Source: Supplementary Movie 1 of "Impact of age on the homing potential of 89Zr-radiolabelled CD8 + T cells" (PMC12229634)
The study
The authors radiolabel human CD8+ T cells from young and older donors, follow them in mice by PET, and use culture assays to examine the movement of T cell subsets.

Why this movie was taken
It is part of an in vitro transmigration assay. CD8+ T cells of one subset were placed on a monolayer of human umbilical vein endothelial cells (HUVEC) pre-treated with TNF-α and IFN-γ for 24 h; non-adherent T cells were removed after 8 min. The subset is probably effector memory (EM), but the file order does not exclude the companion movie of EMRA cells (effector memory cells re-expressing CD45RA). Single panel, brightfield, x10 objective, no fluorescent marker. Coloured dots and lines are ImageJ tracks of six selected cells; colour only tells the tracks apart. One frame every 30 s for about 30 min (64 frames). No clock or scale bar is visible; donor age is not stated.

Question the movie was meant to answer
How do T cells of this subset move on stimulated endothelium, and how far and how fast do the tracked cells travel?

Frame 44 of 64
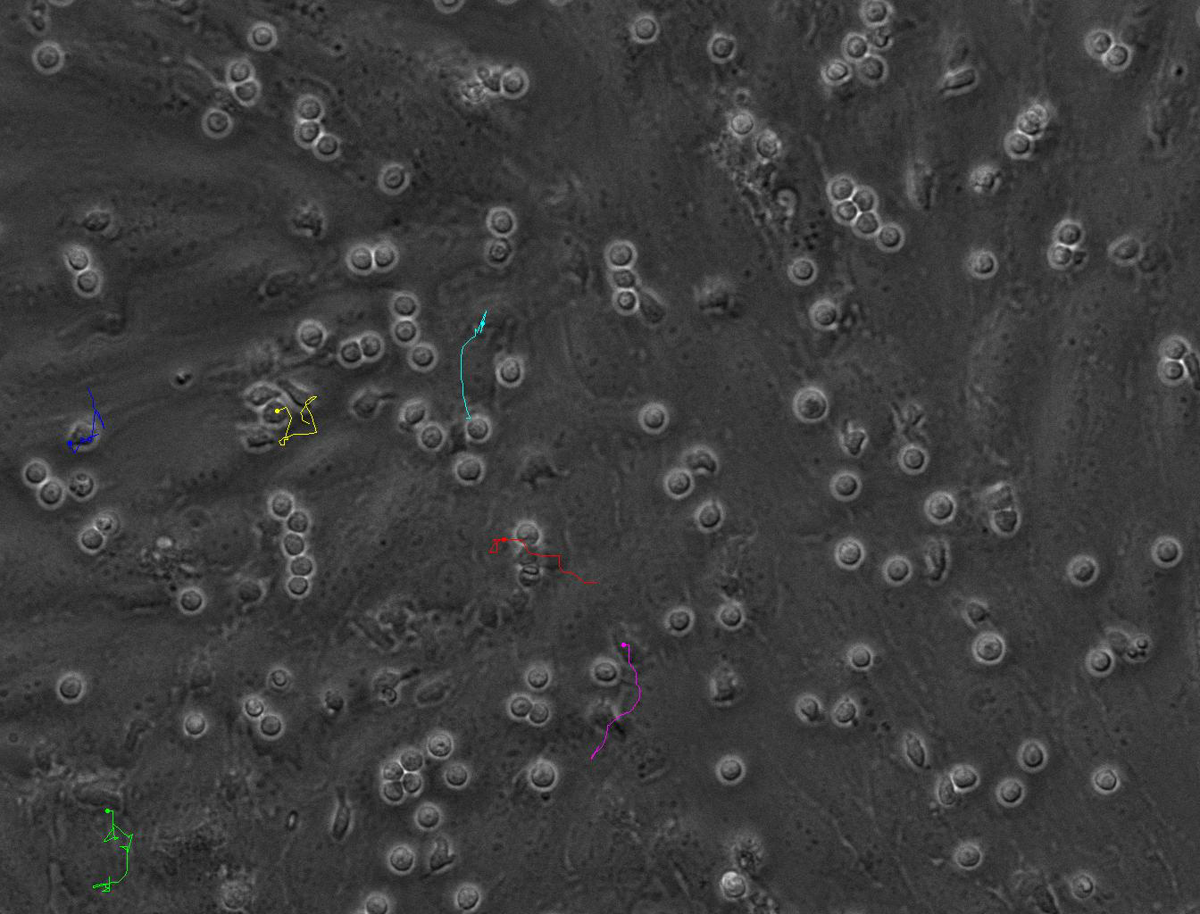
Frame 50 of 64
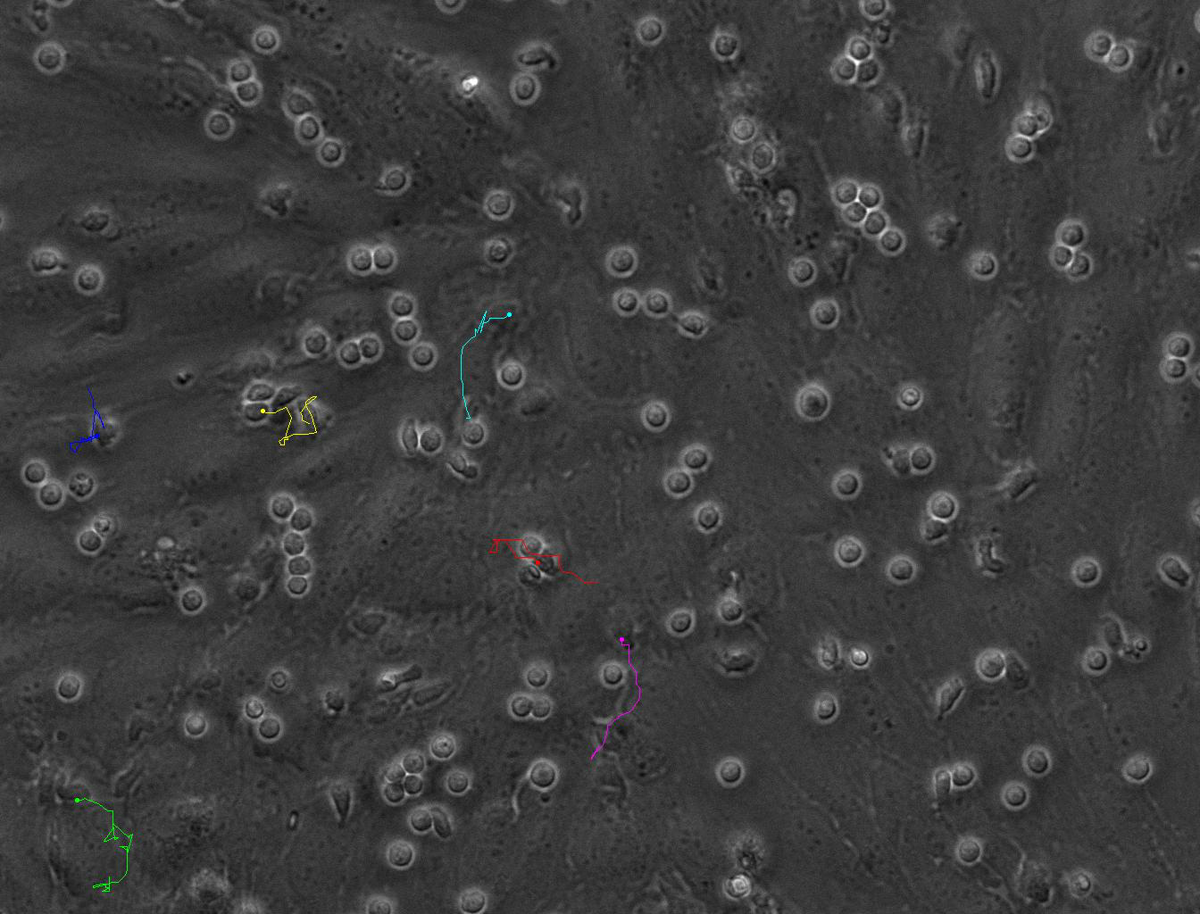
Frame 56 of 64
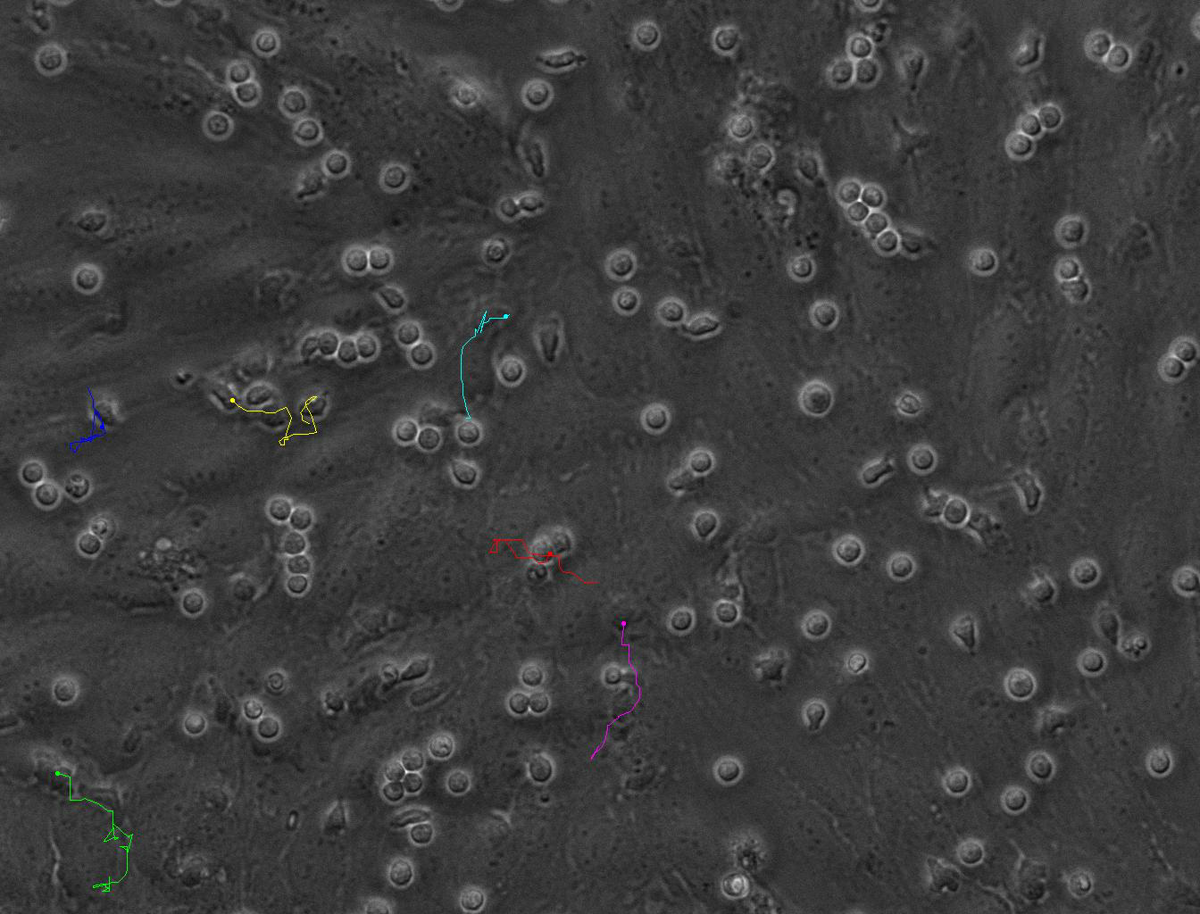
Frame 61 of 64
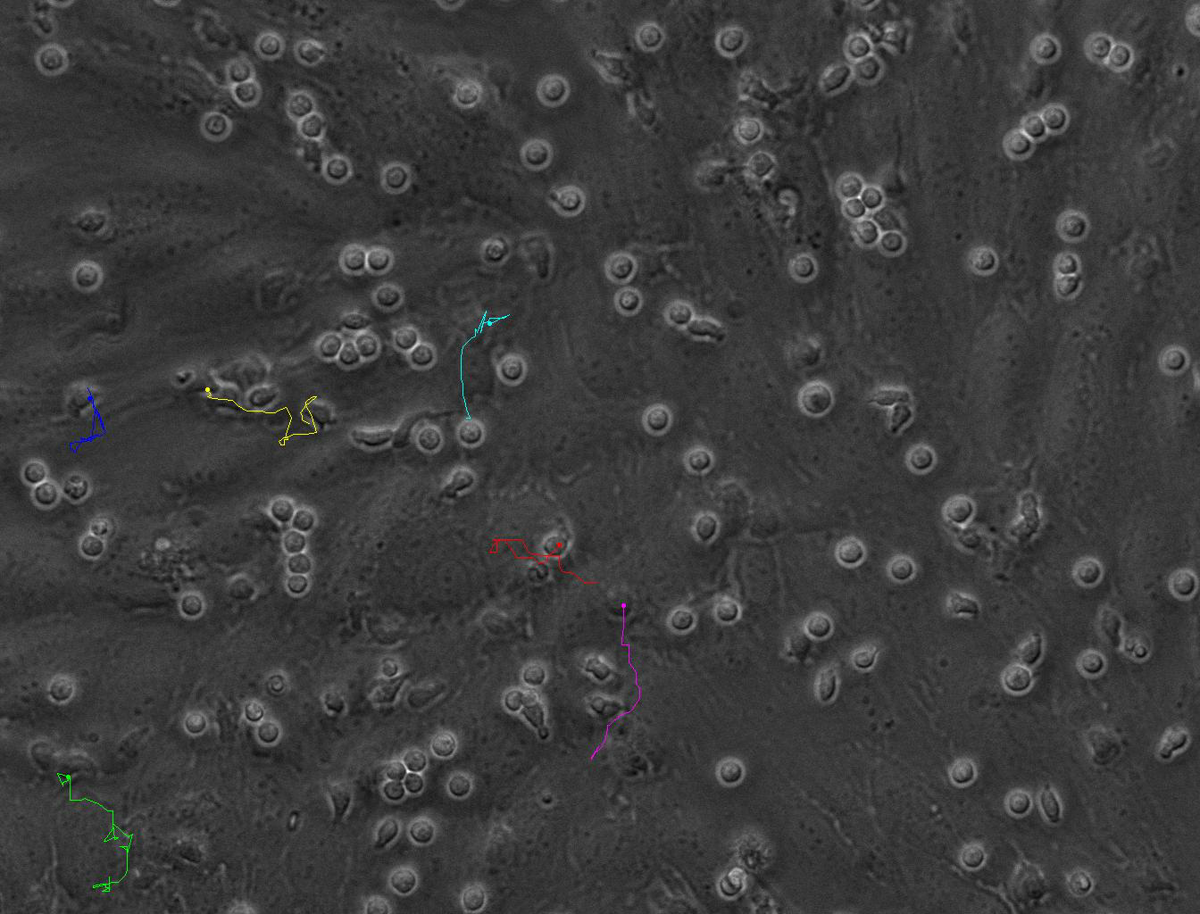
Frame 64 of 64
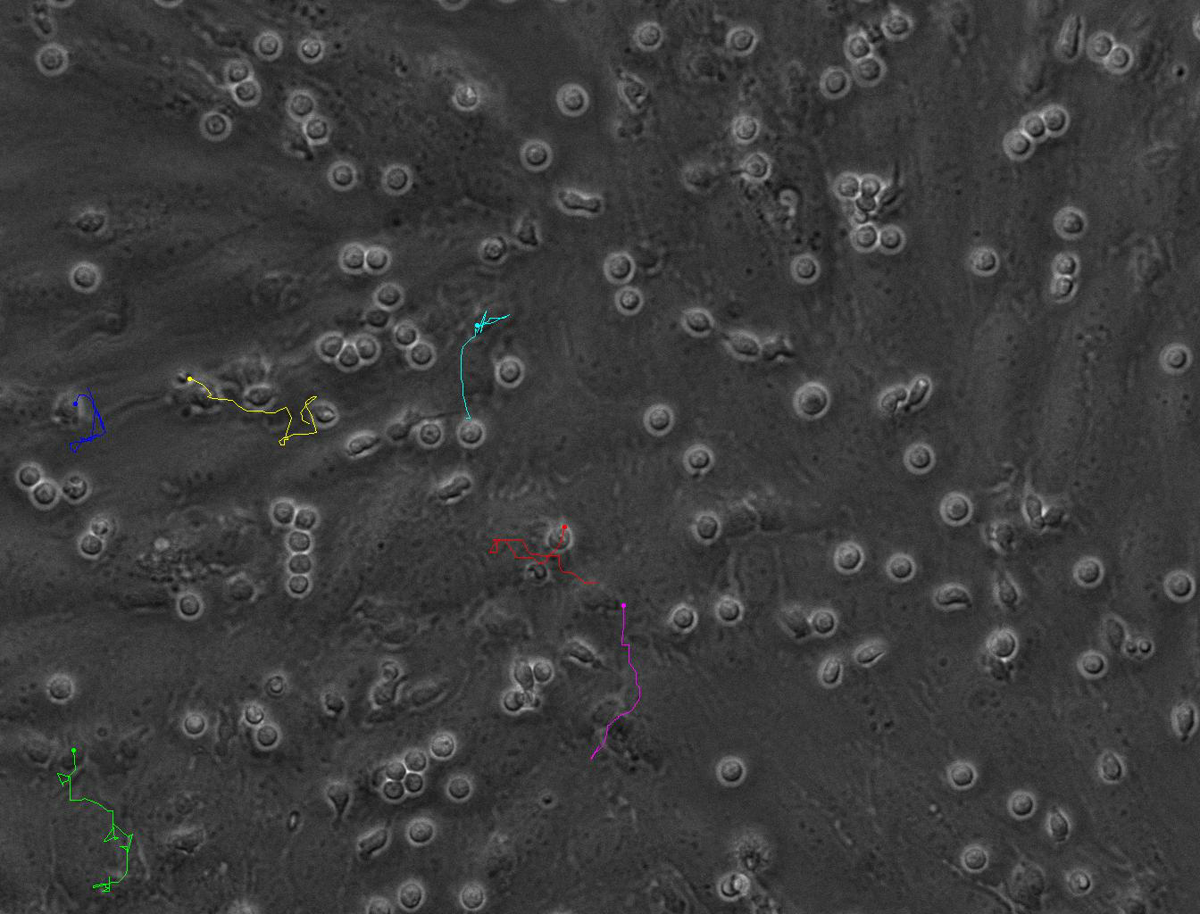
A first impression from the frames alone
A T cell arrested for about 28 min goes from round to almost invisible in about 2.5 min. Seen: this lone haloed cell holds its place from frame 1 to 56, is oval by 58, halo-free by 60 and a faint patch by 61-62, shifting only about one diameter. By frame 64 a crawler from a neighbouring pair meets it. No partner covers it at the start, so identity is secure from round to faint, unlike most crossing candidates in the notes. Inference: either a very late start to crossing after long arrest, or sudden thin apical spreading. The long wait followed by a fast switch is not explained by one shared activation step after the wash.

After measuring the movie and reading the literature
A resting T cell suddenly starts to crawl
One human T cell that sat round and still on a layer of blood-vessel cells for about 28 minutes flattened within about two minutes, looked faint for a minute or so, then partly regained contrast as it moved off; several neighbours also left the round state late.

What cannot be tested comes first. These files have no height information, no junction marker and nothing after frame 64, so neither crossing nor apical position can be proved, and no trigger can be assigned.

What is seen is one cell. It stays round and haloed from frame 1 to 56, net 4 px in 27.5 min, apart from a brief contact near frames 44-48. From frame 57 it elongates and moves. At 60-62 its bright halo pixels drop from about 550 to 173-233, while two of two round neighbours do not dim. Drift is small and no frame is repeated.

The first description needs correcting. The cell is dim but not nearly invisible, and it travels about 58 px net, two halo diameters, by frame 64. In frames 63-64 contrast partly returns. I checked this on the side away from the neighbouring crawler: SD goes 22.3, 15.9, 17.4, 20.8 at frames 56, 62, 63, 64. The halo itself recovers little (342, 104, 133, 151 bright pixels), which counts against full recovery.

I read this as an arrested T cell that polarises, spreads thinly and begins to crawl, probably on top of the endothelium (about 68%). The reader offered late crossing or apical spreading; the second fits better. Late departure is not unusual here: by eye, 10 of 35 long-held round tracks end in a true round-to-elongated change, 6 of these were round from the start, and 4 of the 6 change at about frames 53-57. Fading is less usual, 2 of 10. The other faint cell, near (677,483), may have crossed, but its partner hides its identity. A third, near (540,769), fans out and then crawls, but was never as dim. Three of the 10 round up again. In the companion movie one cell elongates and fades over frames 58-64, with no later frames. Beginning or partial crossing therefore keeps about 22%.

The paper plots only distance and speed, with tracks on stills (Fig. 4D-F). The nearest result I opened, PMC6460670, already measures the time from arrest to first crawling for CD4 T cells on brain endothelium, and PMC10229608 describes stationary, crawling and crossing CD8 cells. PMC6527389 uses brightness change on HUVEC as the sign of crossing. What is left is one long-waiting human CD8 cell without flow and a hint that brief halo loss need not mean crossing. This is a small case of a known kind.

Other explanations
1. Diapedesis begun near frame 60, whole, partial or aborted (about 22%). For: halo loss is the usual phase sign of crossing; 8 of 10 switching cells do not fade this way; the halo is still under half at frame 64. Against: dark/bright contrast is rising at 63-64 on the side free of the other cell. The other faint cell, near (677,483), stays faint from 57-60 and may be the outlined flat body at 61-64; its partner makes identity unsure, so it is a candidate crossing and not a control.
2. Focus, exposure or drift (under 2%): 2 of 2 neighbours unchanged.
3. Death, detachment or identity swap (about 5%). For: 30 s gaps and hand-marked centres in 57-64. Against: continuous steps of 6-13 px, and the approaching crawler is visible separately in the same frames.
4. Triggered by the contact at frames 44-48 (about 3% as the whole story): 4 min or more earlier, one case, untestable; it could coexist with the best explanation.

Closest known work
Nearest: PMC6460670 (opened). Arrested effector/memory CD4 T cells on brain endothelium under flow are scored as probing, crawling or crossing, and the time from arrest to first crawling is measured per cell. Same: delayed start of crawling after arrest, by phase contrast. Differs: mouse CD4 cells, flow, 15 min scoring window. Left over here: a human CD8 cell without flow waiting 28 min, and the brief faint stage.
PMC10229608 (opened): mouse CD8 T cells on brain endothelium probe in place, crawl, or cross after either. Differs: antigen, flow.
PMC6527389 (opened): CD4 T cells on HUVEC tracked from spreading to transmigration, called by phase-brightness change. Differs: flow, no late starters; it takes the brightness change as crossing.
PMC9582530 (opened): human effector memory T cells on TNF-treated endothelium, above or below judged by phase contrast; antigen-recognising cells round up. Differs: superantigen, fixed end points.
PMC5810271 (opened): arrest, polarised luminal crawling, crossing, subendothelial crawling as the standard sequence.

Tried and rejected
Automatic survival as a waiting-time distribution: strict linking leaves 16 of 43 haloed cells holding at frame 62 or later, looser linking 26 of 43 at frame 64; most track ends are not switches, so no rate is given. The count of 10 of 35 is one reader's judgement by eye. The cell near (540,769) as proof of a reversible faint stage: rejected, SD stays at 18.8-20.9. First contrast window for frames 63-64: replaced, since the neighbour could contaminate it. Three of the 10 switching cells (near (1168,565), (400,304), (845,570)) become round again, so elongation does not always mean lasting departure. Speeds in micrometres were not used, as pixel size is not stated. Literature searches: checks.

